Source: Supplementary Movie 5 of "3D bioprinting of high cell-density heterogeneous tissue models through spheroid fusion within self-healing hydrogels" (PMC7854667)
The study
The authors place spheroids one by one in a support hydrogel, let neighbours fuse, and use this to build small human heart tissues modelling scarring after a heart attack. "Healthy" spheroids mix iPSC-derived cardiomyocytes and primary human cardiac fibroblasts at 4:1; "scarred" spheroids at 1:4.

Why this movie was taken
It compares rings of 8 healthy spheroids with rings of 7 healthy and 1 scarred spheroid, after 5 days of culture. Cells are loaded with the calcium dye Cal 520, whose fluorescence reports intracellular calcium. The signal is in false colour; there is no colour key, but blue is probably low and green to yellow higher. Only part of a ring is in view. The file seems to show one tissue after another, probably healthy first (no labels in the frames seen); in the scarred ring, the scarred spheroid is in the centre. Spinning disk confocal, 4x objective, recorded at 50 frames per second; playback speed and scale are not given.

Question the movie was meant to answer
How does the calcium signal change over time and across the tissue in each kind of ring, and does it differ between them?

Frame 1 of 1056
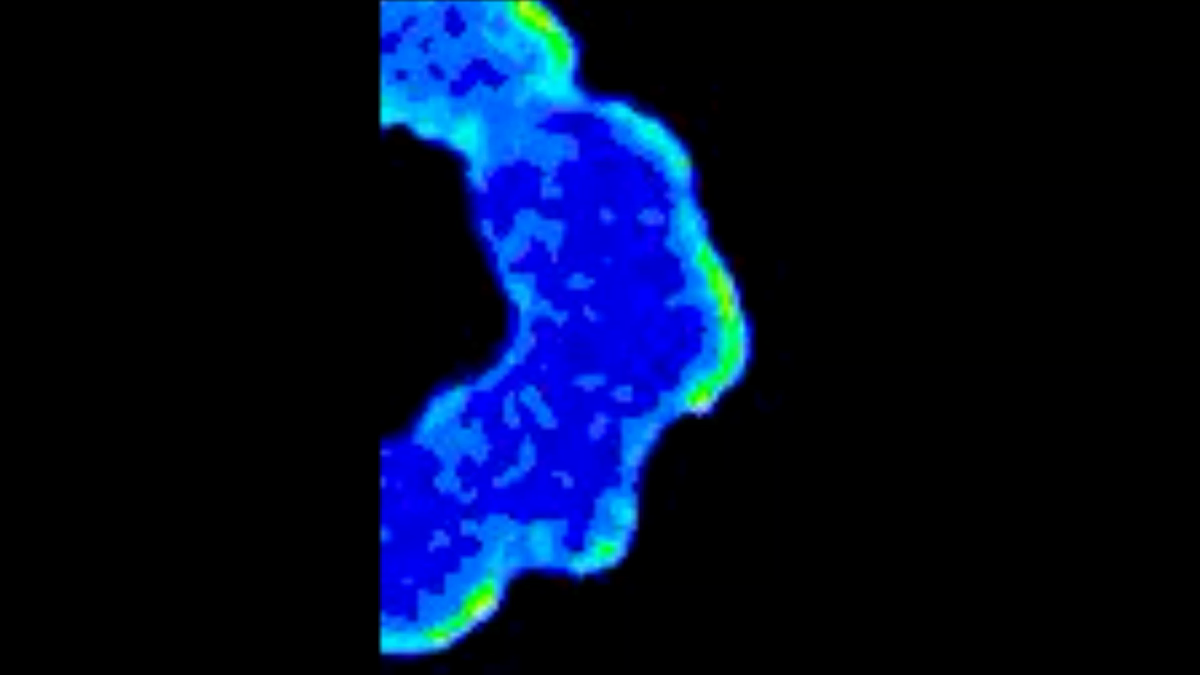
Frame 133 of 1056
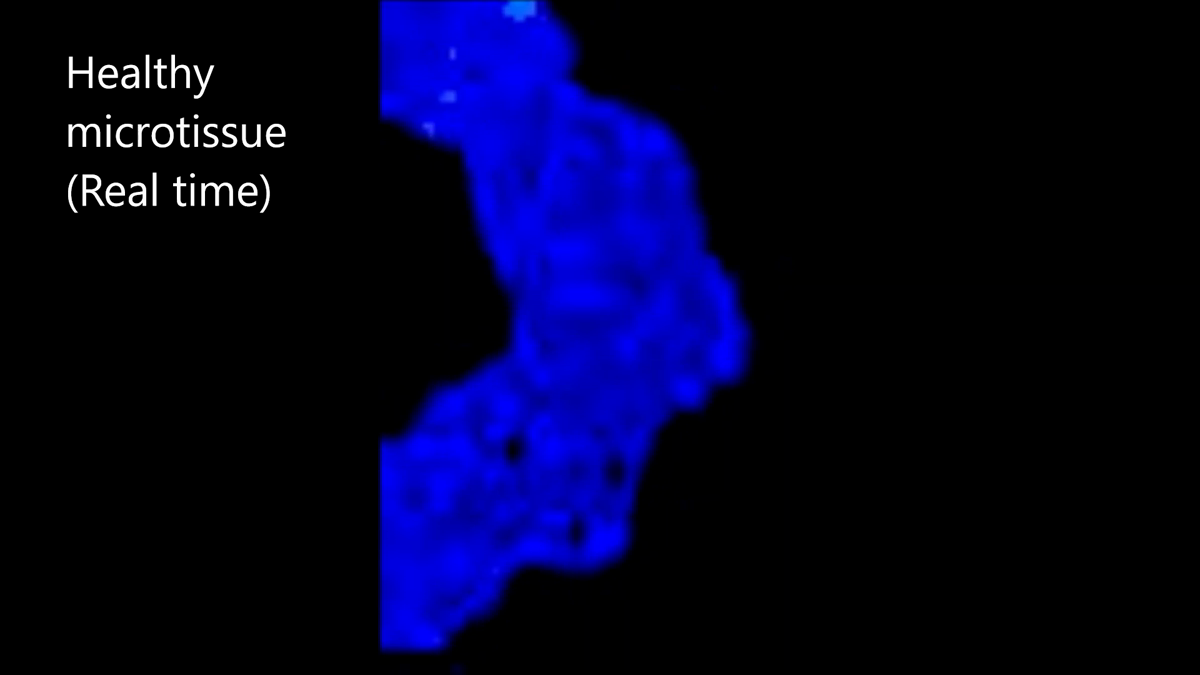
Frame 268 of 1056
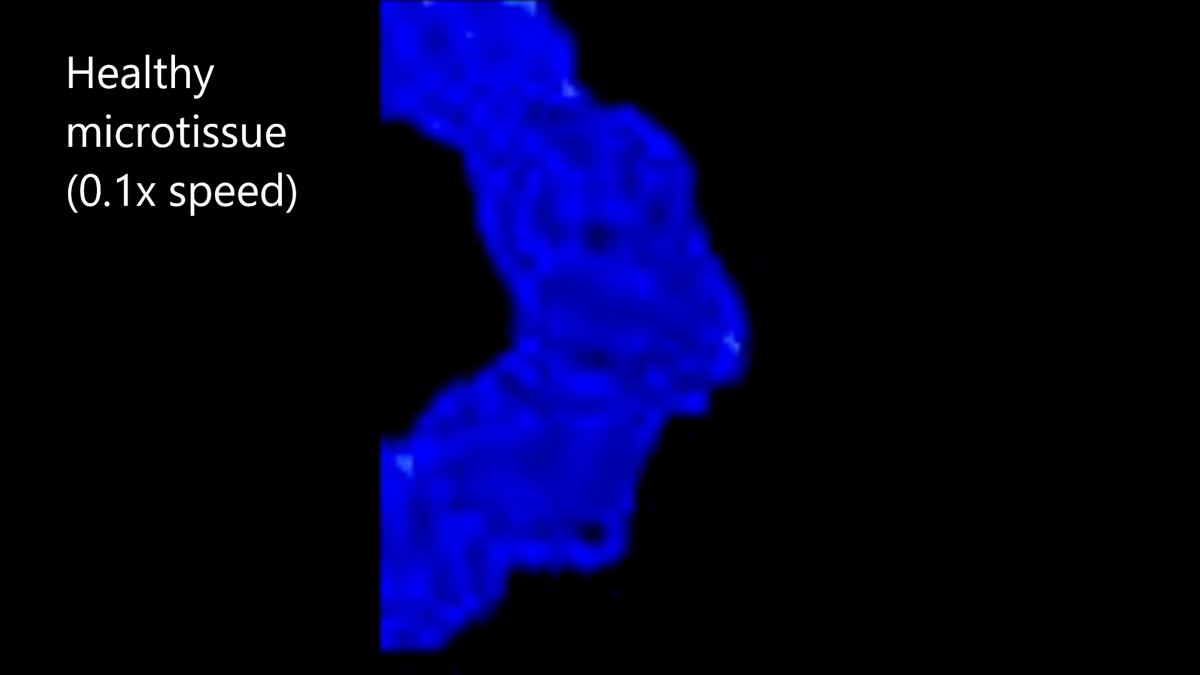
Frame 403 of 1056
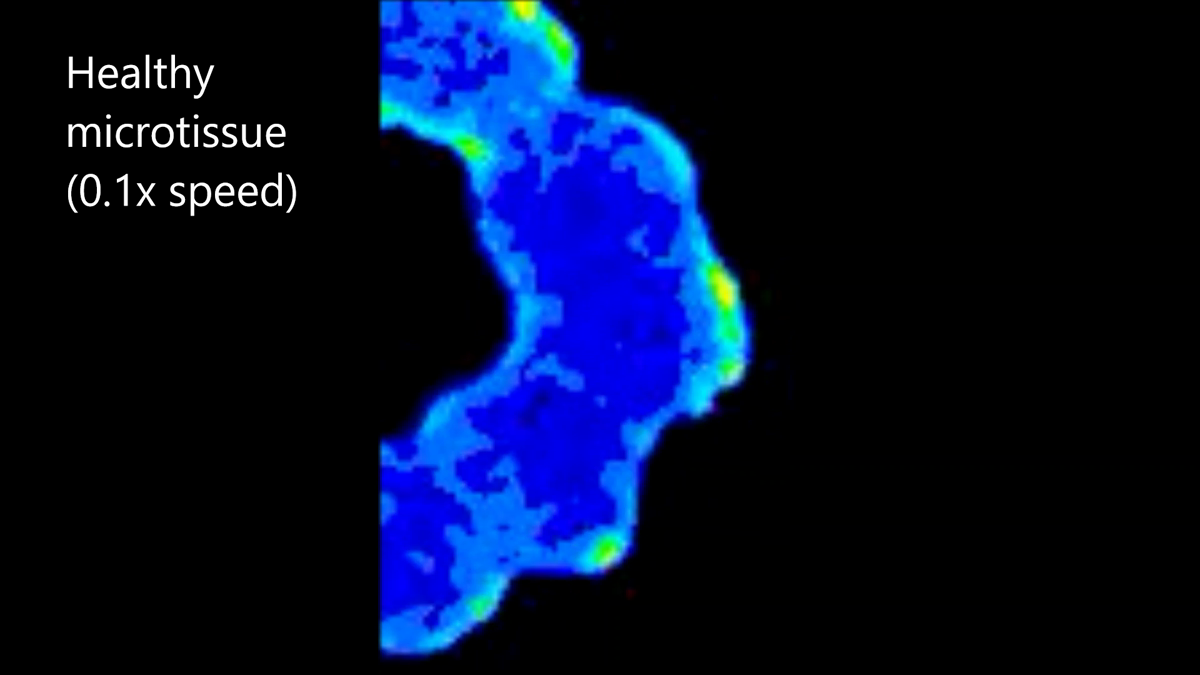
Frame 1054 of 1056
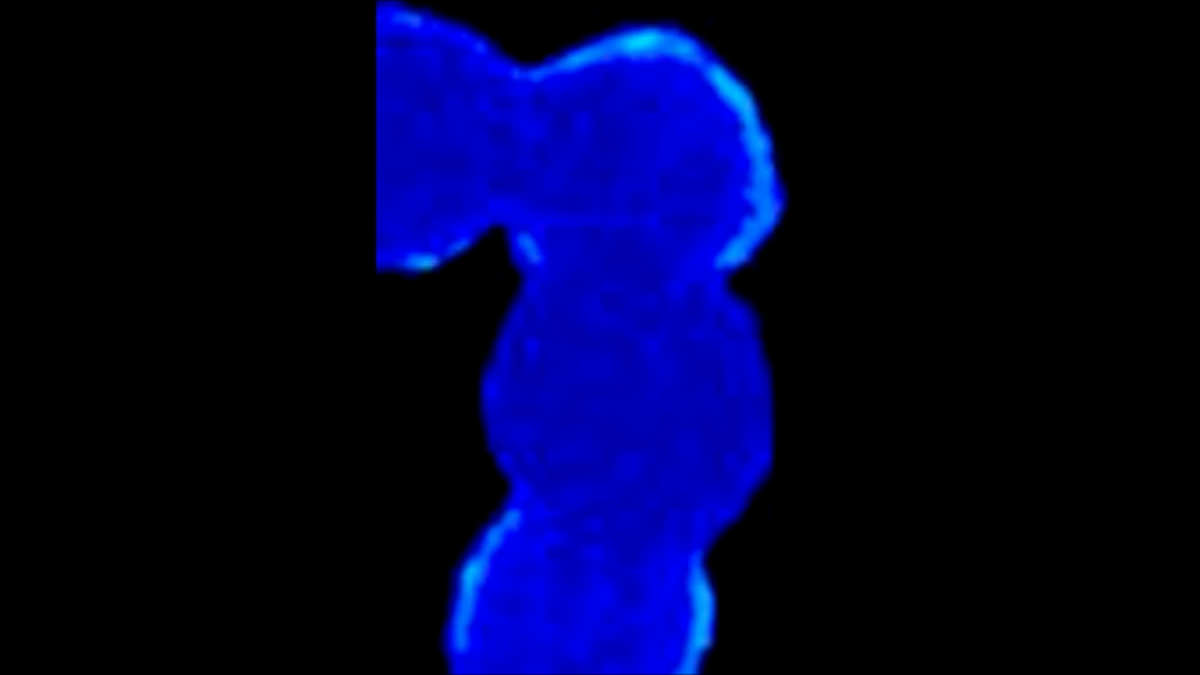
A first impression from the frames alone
Both sides of the scar fire on every beat, with a lag short enough to fit travel round the ring. Seen: the scarred spheroid stays near baseline while its lower neighbour and the two upper spheroids fire in both beats. The lower side starts about one recorded image (about 20 ms) earlier in the replay. Prior work cited in the notes gives about 100 ms of delay across a pure fibroblast spheroid and about 6 ms across a cardiomyocyte spheroid. Inference: at about 6 ms per spheroid, a wave crossing all seven healthy spheroids would take only about 40 ms. A pacemaker somewhere on the unseen part of the ring could therefore give this order and lag even if the scar conducted nothing. The closed ring may hide a complete block.

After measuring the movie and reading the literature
Heartbeat may go around, not through, a scar
In one ring of fused heart-tissue balls, the two sides of a nearly silent scar ball fire about 20 thousandths of a second apart, and the order of firing leans towards the signal having travelled round the healthy part of the ring, so the reported "delay across the scar" may not measure what the scar itself conducts.

What is untested comes first: nobody cut the ring, paced one flank, or imaged this whole ring, so the route of the signal is inferred. The evidence is one ring and two beats; the slow section replays the first beat.

What is seen: the fibroblast-rich scar spheroid stays almost dark while healthy spheroids on both sides fire in 2 of 2 beats. In beat one the lower side leads by one image, 20 ms, as the authors label in Fig 5c. In beat two both sides are lit by the first decoded frame, so only the order is seen: lower first. The same timing method on the healthy ring spreads only about 5 ms.

Did the signal go through the scar or round the ring? Along the inner edge of the upper tissue, timing runs from the far left towards the scar in both beats, and in the right upper spheroid distance from the left neck predicts lateness in 6 of 6 fits. The upper tissue touching the scar on the right is among the last to fire. These favour the long way round. Against it, nearness to the scar also predicts earliness in 4 of 6 fits, the outer edge is not monotone, the neck and not the leftmost spheroid leads at half-rise, and within the lower spheroid the gradient is inconsistent between its halves and beats. An inner-to-outer gradient could produce part of the pattern. I put round-the-ring travel at about 60% for this ring.

Printed maps of other rings split. In Supplementary Fig 8i activation starts away from the scar and climbs round the healthy spheroids to its far flank. In Fig 5d the single-scar ring has the spheroid beyond the scar firing before its neighbour, which fits crossing. That is 1 clear case of 2. With two scars the delay rises from about 33 to about 120 ms: expected if a bypass is removed, but a separately paced arc would look the same.

Complete block is not shown; slow crossing hidden by a faster detour would look identical. In open, paced chains, pure fibroblast spheroids gave 102 ms or block in 9 of 35, but composition and fusion time differ.

The paper reports the lag and plots the detour, and reads the lag as a property of the scar. What is left as new is narrow: in a closed ring this delay need not measure scar conduction. Supplementary Fig 10 is relevant but not a test: scar duration and amplitude did not change significantly with miRNA, time-to-peak did.

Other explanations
1) Slow conduction through the scar, lower to upper (about 22%). For: scar holds about 20% cardiomyocytes (Fig 4a); timing also depends on distance from the scar neck; in Fig 5d's single-scar ring the spheroid just beyond the scar (about 60 ms) fires before the next (70-80 ms). Against: right part of the upper tissue touching the scar is among the latest, 50.5 ms; left-neck distance is at least as strong a predictor. Linear chains give 102 ms across pure fibroblasts, but cells, density and fusion time differ.
2) Separate pacemakers, near-synchronised (about 12%). For: healthy spheroids beat alone. Against: lower side ahead in 2 of 2 beats; two beats cannot exclude it. It also fits the late arc in the two-scar ring.
3) Mechanical coupling (about 3%): untested.
4) Artefact of display steps, readout or flicker (about 3%): same lower-first order in beat 2 and only about 5 ms spread in the healthy ring argue against.

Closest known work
PMC7854667 (source, opened): same lag; prints a round-the-ring map, credits the delay to the scar.
PMC5929561 (opened; nearest other paper): open linear chain, central fibroblast spheroid, paced at one end, voltage at 979 f/s: 102.2 +/- 27.4 ms (n=24) v 5.9 +/- 1.4 ms across myocytes (n=7); block in 9 of 35. Same: fibroblast spheroid between myocyte spheroids. Differs: no bypass, pure fibroblasts, 7 h fusion.
PMC7070090 and PMC7031392 (search abstracts only): waves circulating in stem-cell heart rings, no scar.
Excitation passing round a blocked region is established knowledge. Left as new: only the point that in this closed-ring assay the published delay need not measure scar conduction; not found in 7 searches.

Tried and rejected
0.1x section as a third beat: rejected, it replays beat 1. Scar pixels as evidence for a crossing wave: too weak and graded from the neighbours. First non-linear colour inversion replaced. My first claim that the leftmost spheroid is earliest: narrowed, true only for the faint signal at frame 847 (0.05 v 0.03 v 0.01) and not for half-rise or beat 2, where the neck leads. Direction regression added; left entry favoured but scar-side distance also matters, so probability lowered from 70% to 60%. Complete block: not supported. Map numbers are read by eye.

